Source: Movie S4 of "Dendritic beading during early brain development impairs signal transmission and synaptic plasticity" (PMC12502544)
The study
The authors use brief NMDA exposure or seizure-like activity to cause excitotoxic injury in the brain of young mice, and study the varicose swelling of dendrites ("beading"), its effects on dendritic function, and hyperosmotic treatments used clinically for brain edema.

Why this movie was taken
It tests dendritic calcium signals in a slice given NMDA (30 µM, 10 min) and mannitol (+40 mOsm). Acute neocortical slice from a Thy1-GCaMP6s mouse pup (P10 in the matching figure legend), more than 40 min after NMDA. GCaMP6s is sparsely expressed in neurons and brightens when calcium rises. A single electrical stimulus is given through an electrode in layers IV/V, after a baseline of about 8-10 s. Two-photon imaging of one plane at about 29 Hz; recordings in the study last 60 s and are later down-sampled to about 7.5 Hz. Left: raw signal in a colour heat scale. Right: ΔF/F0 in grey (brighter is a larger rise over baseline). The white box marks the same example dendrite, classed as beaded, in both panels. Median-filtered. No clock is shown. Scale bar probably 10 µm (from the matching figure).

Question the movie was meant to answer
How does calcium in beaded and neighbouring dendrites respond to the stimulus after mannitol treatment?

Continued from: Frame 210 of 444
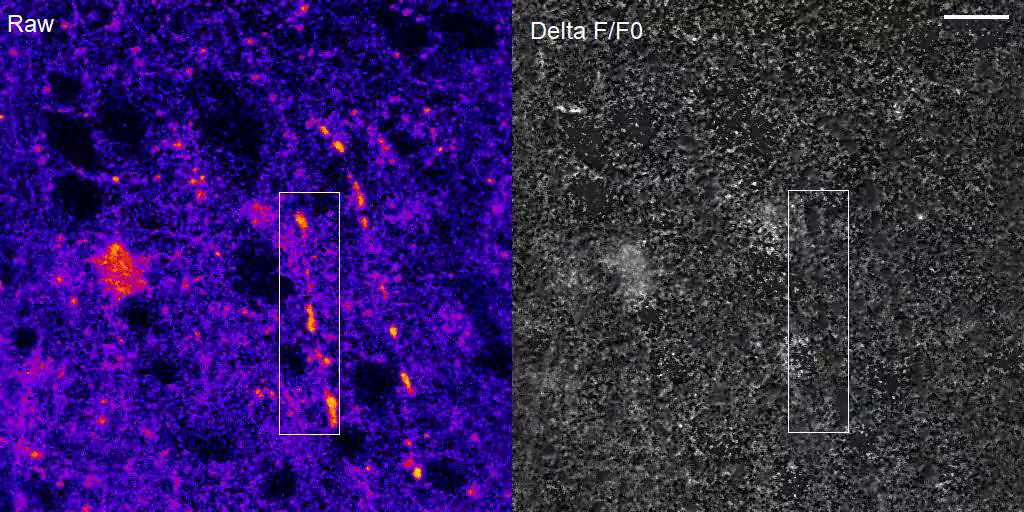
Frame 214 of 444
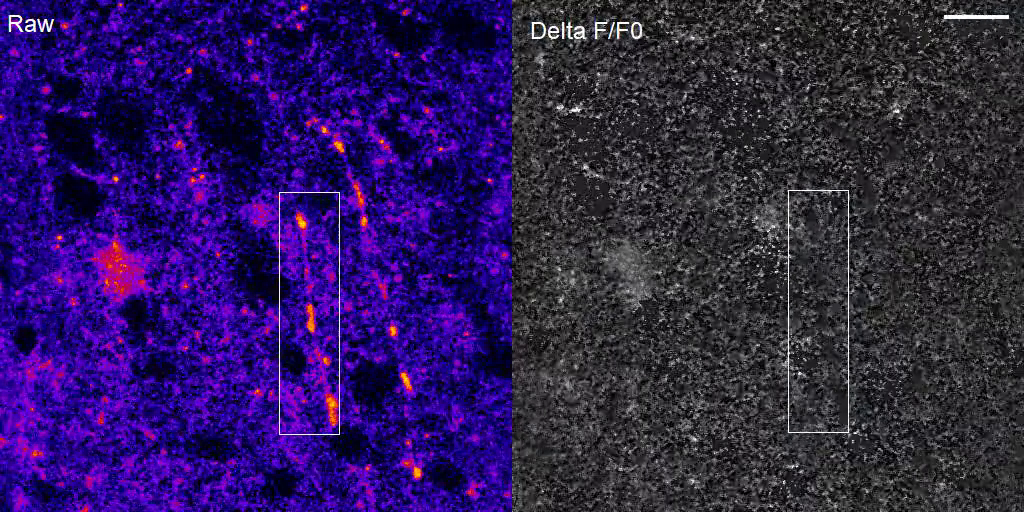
The large soma left of the boxed dendrite is clearing its calcium steadily, dimming in both raw GCaMP6s and ΔF/F0 to about a quarter of its peak rise over about 0.5 s (if the movie spans 60 s). The smaller body at the box's upper end is at about a fifth. The rimmed cell's ring flickers in and out of the noise from frame to frame, but on average it keeps falling and stays ahead of the large soma in its recovery.

The boxed dendrite now shows a thin, nearly continuous thread between its uppermost and middle beads, and its beaded neighbour shows a similar link between upper beads. Neither link rises in ΔF/F0, so they probably became visible through darker surroundings rather than late calcium entry. These dendrites look constricted rather than severed here, although visible continuity does not show that signals conduct through the necks. The beads themselves remain unresponsive and swollen.

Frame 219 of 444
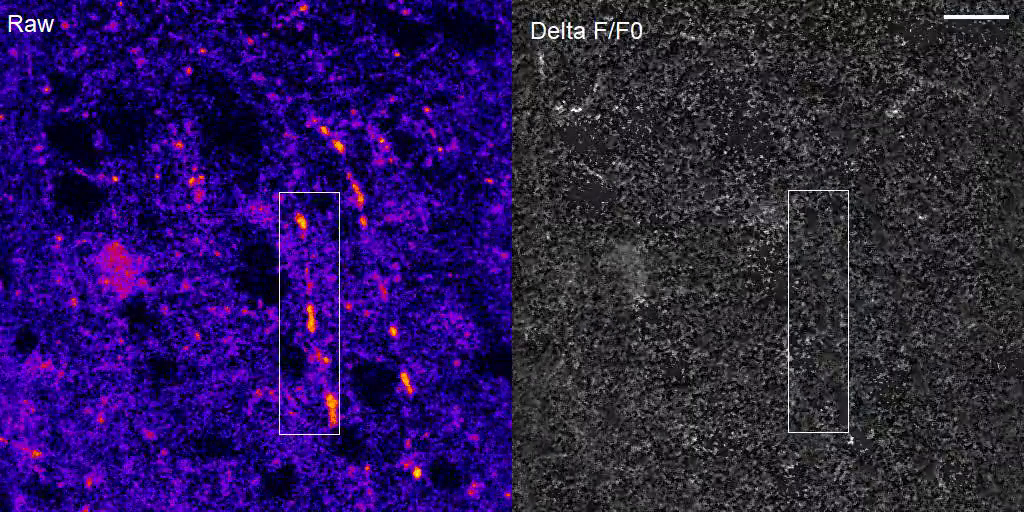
The cell bodies are nearing the end of calcium clearance. Over about 0.7 s (if the movie spans 60 s), the large soma left of the boxed dendrite dims a little further in raw GCaMP6s and keeps only a faint patch in ΔF/F0, just under a fifth of its peak rise. The smaller body at the box's upper end holds a similar fraction, though its small patch is harder to see, while the rimmed cell shows briefly and sinks into the noise. The two bodies are thus finishing together, so size alone does not set the last part of recovery.

The thread between the boxed dendrite's uppermost and middle beads breaks up again within a few frames, while the beads keep their brightness. The neck is probably near the detection limit in single frames, since a real severing would be unlikely to alternate with continuity like this. The beaded dendrites show no late rise even now that most of their neighbours have almost recovered, and no visible shrinkage under mannitol.

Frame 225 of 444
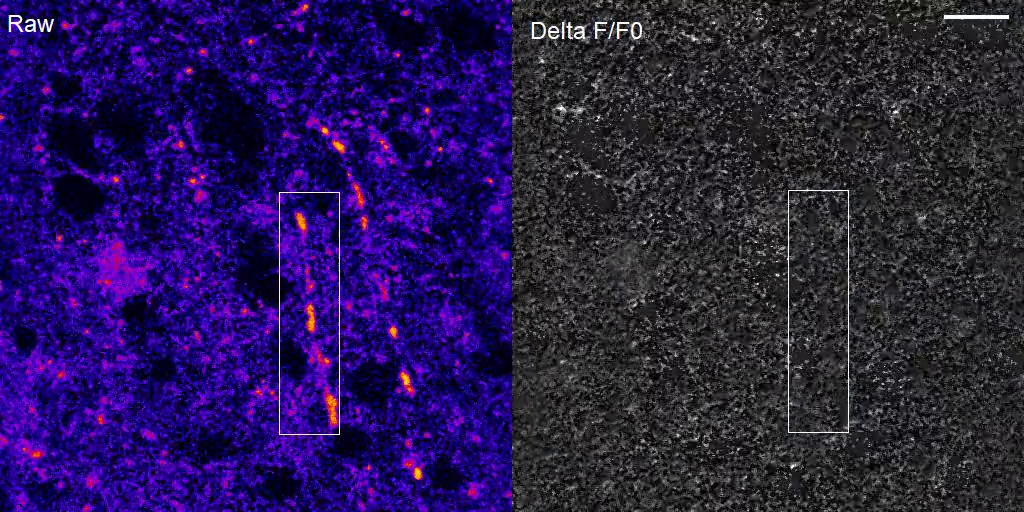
The last responding cell bodies are completing their recovery, roughly 8 s after the calcium rise began (if the movie spans 60 s). Over the latest 0.8 s or so, the large soma left of the boxed dendrite fades in raw GCaMP6s to about a tenth of its peak rise, leaving barely a trace in ΔF/F0, and the rimmed cell is lost in the noise. These cell bodies have cleared nearly all of the evoked load.

A few thin processes around the cluster of dark cell bodies still stand out in ΔF/F0, and they are brighter in raw GCaMP6s than before the response; one keeps over a third of its peak rise while the neuropil has fallen below a twentieth. They probably hold calcium longer, perhaps through weaker extrusion or slow release from mitochondria, which is a guess. The tissue drifts slightly, but these processes stayed dim while it drifted just as much before the response.

The boxed dendrite's thread comes and goes again between its upper beads, fitting a neck near the detection limit. The beads neither brighten nor visibly shrink, so the beaded dendrites have shown no clear response of their own throughout their neighbours' rise and recovery.

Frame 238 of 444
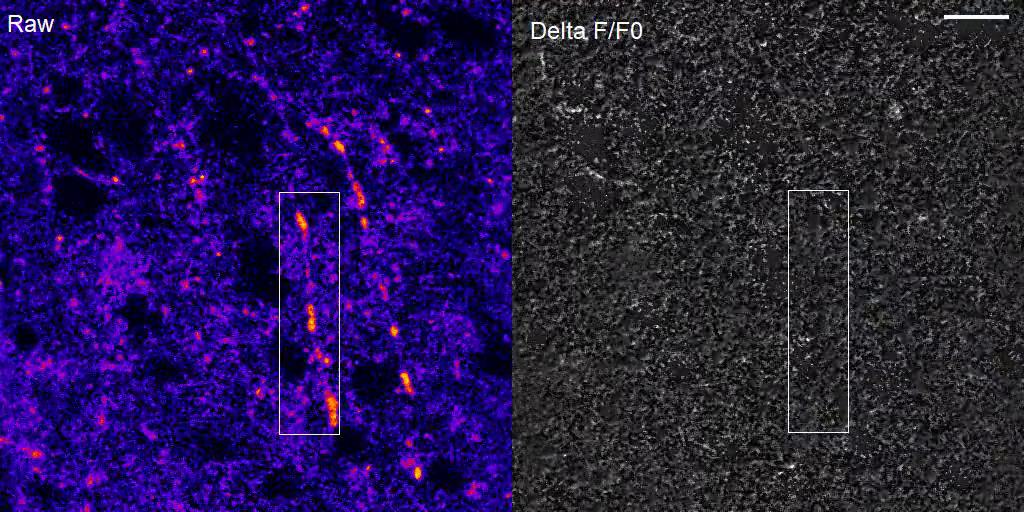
The large soma left of the boxed dendrite is finishing its return to rest, about 10 s after the calcium rise began (if the movie spans 60 s). Over the latest 1.8 s or so, it dims slowly in raw GCaMP6s to a faint patch and leaves no reliable trace in ΔF/F0. The neuropil is already near its resting level, and no second wave or spontaneous event follows, so one stimulus has not tipped these neurons into renewed firing.

The thin processes around the dark cell bodies do not follow the soma down. Some fade only slowly, and one that curves between two dark bodies stays level, at over a quarter of its peak rise. They dimmed with the rest of the tissue and then held this remainder, so residual calcium that is removed slowly is the likelier reading, though a small focus change after the stimulus cannot be excluded for the level one.

The boxed dendrite's thread between its upper and middle beads now shows in most frames, again without a matching ΔF/F0 rise, which supports a thin, intact neck. The beads remain bright, swollen and unresponsive, with no visible shrinkage under mannitol.

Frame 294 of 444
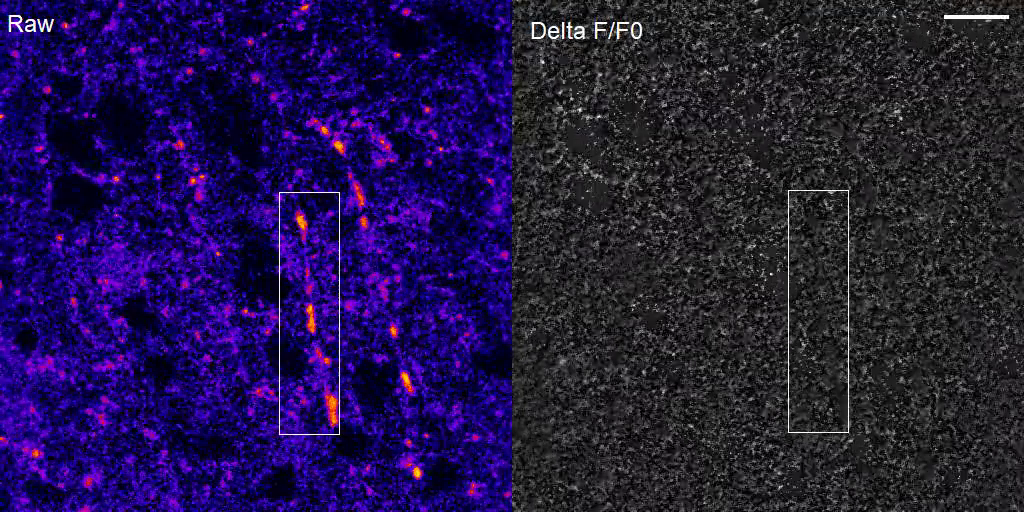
The responding cell bodies and most of the neuropil have settled back to rest, about 17 s after the calcium rise began (if the movie spans 60 s). Over the latest 7.5 s or so, the large soma left of the boxed dendrite loses what little extra GCaMP6s signal it had and returns to its faint resting patch, with no distinct ΔF/F0 signal. No second wave or spontaneous event follows.

A few thin processes are not yet at rest. Those around the dark cell bodies, and a couple beyond the beaded neighbour, remain brighter than before the stimulus; some are fading slowly, with about 15-30% of their peak rise left, and the curved one stays level. Calcium removal has thus restored balance in most neurites, but apparently not everywhere, which may mark weaker extrusion in these branches after NMDA; that cause is a guess.

The boxed dendrite's thread between its upper and middle beads persists in part, without a ΔF/F0 rise, which supports a surviving thin neck. The beads neither brighten nor visibly shrink, so these dendrites show no late response and no reversal of beading under mannitol on this timescale.

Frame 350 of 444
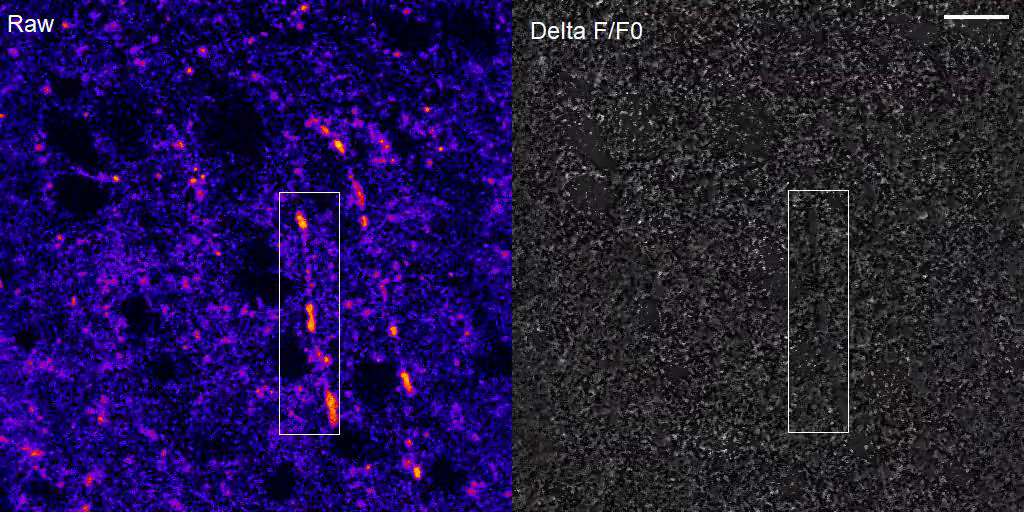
Most neurons stay at rest through this interval, reaching about 25 s after the calcium rise began (if the movie spans 60 s). No cell body, neurite or patch of neuropil starts a new rise, so the single stimulus has left neither renewed firing nor a secondary calcium climb. The slow processes around the dark cell bodies are now completing their own recovery, most of them fading to about a tenth of their peak rise. Only the curved one between two dark bodies keeps a steady excess, so its balance of calcium entry and removal may have settled at a higher level, or its focus may have changed.

The boxed dendrite's beads hold a steady raw GCaMP6s signal. They are therefore neither visibly accumulating more calcium nor unloading a high level over these seconds, although a nearly saturated indicator could hide modest changes. Their faint, smooth silhouette in ΔF/F0 probably reflects the lower relative noise of bright structures, not falling calcium. The thread between the upper and middle beads remains partly visible, fitting a thin surviving neck.

Neither this dendrite nor its beaded neighbour visibly shrinks or smooths. Any effect of mannitol on shape must act more slowly than this, or has already reached its limit here.

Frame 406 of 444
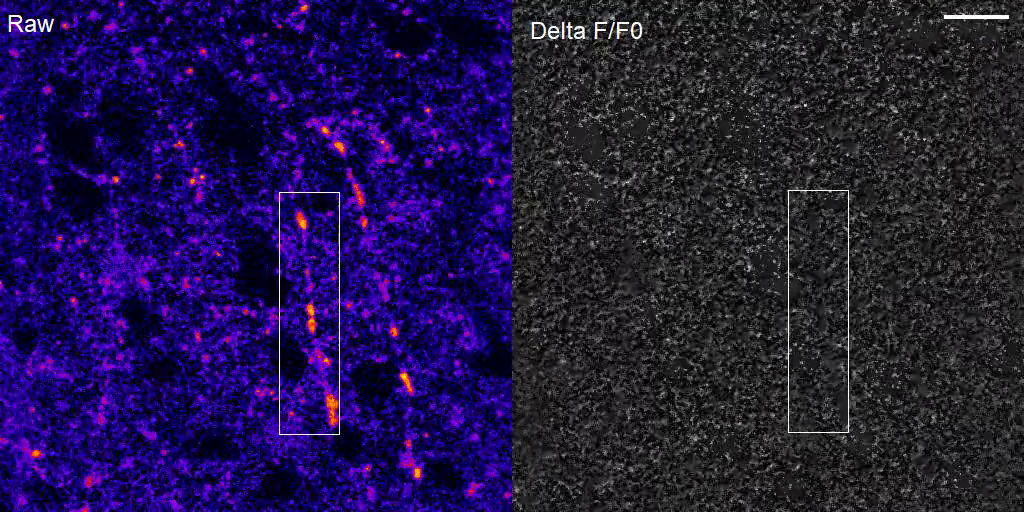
Nearly all neurons remain at rest, about 32 s after the calcium rise began (if the movie spans 60 s), with no second wave or renewed network activity. The large soma left of the boxed dendrite keeps only its faint resting GCaMP6s patch. The curved thin process between two dark bodies flickers in single ΔF/F0 frames, but its raw signal holds at the same raised level it has kept since the response, still over a quarter of its peak rise. It is therefore not firing anew: lasting local calcium or a small focus change since the stimulus could explain it. The other slow processes have faded almost to rest.

The boxed dendrite shows no late response. The thread between its upper and middle beads varies from nearly continuous to barely visible, fitting a thin neck near the detection limit. The middle and lower beads look slightly more fragmented at the end, but their positions and overall lengths hold, so this is probably noise or a small focus change rather than recovery. Beading thus persists under mannitol through this interval.

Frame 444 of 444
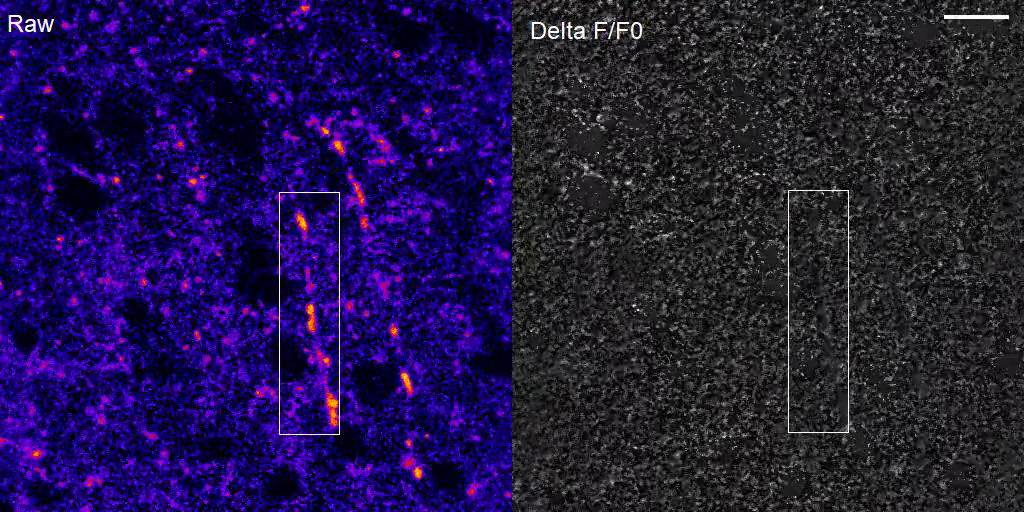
The neurons end the recording almost entirely at rest, about 38 s after the calcium rise began (if the movie spans 60 s), with no second wave or renewed activity. The curved thin process between two dark bodies still shows in ΔF/F0 in most frames, and its raw GCaMP6s signal remains clearly above its level before the stimulus. It rose with the evoked response, fell part of the way and then stayed there, so it may hold a lasting local calcium gain; a focus change at the stimulus is the alternative.

The boxed dendrite's middle bead looks whole again, so its earlier fragmentation was noise or focus. The thread above it persists in most frames, again fitting a thin, surviving neck.

Overall, nearby neurons raised and mostly cleared calcium while this dendrite and its beaded neighbour stayed swollen, with no response that could be told from light spilled by the neuropil. Beading and failed signalling thus coexist here despite mannitol, but this movie cannot separate lost calcium entry from a saturated indicator, or show that beading itself causes the failure.

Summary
Neurons normally raise calcium through synaptic receptors, voltage-gated channels and spikes, then remove it with pumps and exchangers. Here, the neurons rested until frame 164, about 22 s if 444 frames span 60 s. That is later than the stated 8-10 s baseline, so this recording probably has a longer one. At frame 165 GCaMP6s brightened across the whole field, passing 90% of its peak by frame 167. The lower field's slight lead at frame 165 fits scan order, not a spreading wave. Somata levelled off by frame 173. The neuropil fell to half of its peak rise in under 3 s and to less than a fifth by frame 201 (about 5 s); the large soma needed about 5 s for half and 8-10 s to recover (frames 225-238), probably because it has less membrane per volume. A few thin processes were slower still, fading over 15-30 s, and one stayed raised to the end. No second wave followed through frame 444, about 38 s after onset.

The boxed dendrite and its beaded neighbour behaved differently. Excess NMDA receptor activation probably loaded them with ions and water, swelling them into beads. They started bright, showed little relative rise, and remained beaded throughout, despite mannitol. Neurons are reported to lack functional aquaporins and to resist osmotic volume change (PMC8536653), which may help explain why.

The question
After mannitol, the neighbouring neurites and somata responded strongly and mostly recovered, whereas the boxed dendrite and the beaded dendrite beside it showed no clear calcium rise of their own. Frames 167-173 show this best: both are dark ΔF/F0 silhouettes within a bright field, including stretches between beads. Their raw signal gained about half as much as the adjacent neuropil, with the same time course, and unlabelled dark gaps gained nearly as large a share, so spilled light may account for most of it. Frames 201-225 show no delayed response, and frame 444 shows persistent beading.

The movie answers clearly for relative calcium change in these two dendrites, but only partly overall. A small true rise could hide under the spilled light, and nearly saturated GCaMP6s could hide calcium entry. With one treated slice, no before-treatment view and no untreated comparison, it cannot show whether mannitol rescued other dendrites, including those now responding, or whether beading causes the failure.

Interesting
1. Beaded dendrites are among the brightest structures at rest (frame 1), while many responsive neurites are nearly invisible. This could mean raised resting calcium, or simply more indicator or volume. Confidence: high for the pattern, low for the cause. Calcium-lifetime imaging, or a low-affinity indicator with a calcium-insensitive marker, could separate these.

2. Several thin processes, mainly around the cluster of dark cell bodies, stay bright long after their neighbours recover (frames 225-350), and a curved one holds over a quarter of its peak rise at frame 444. Some branches may clear calcium poorly although they are not visibly beaded. Confidence: high for the slow fading, low for the cause; for the curved one, a focus change is possible. Repeated stimuli with a calcium-insensitive marker, and drugs that block pumps, exchangers or mitochondrial uptake, could test this.

3. A responsive neurite lies within about 3 µm of the uppermost silent bead (clearest at frames 189-197), suggesting that injury depends on cell or branch rather than location. Confidence: moderate; its parent cell is unknown and the scale bar is uncertain. Tracing both processes to their somata and recording from them could test whether receptor content, spiking or membrane potential differs.

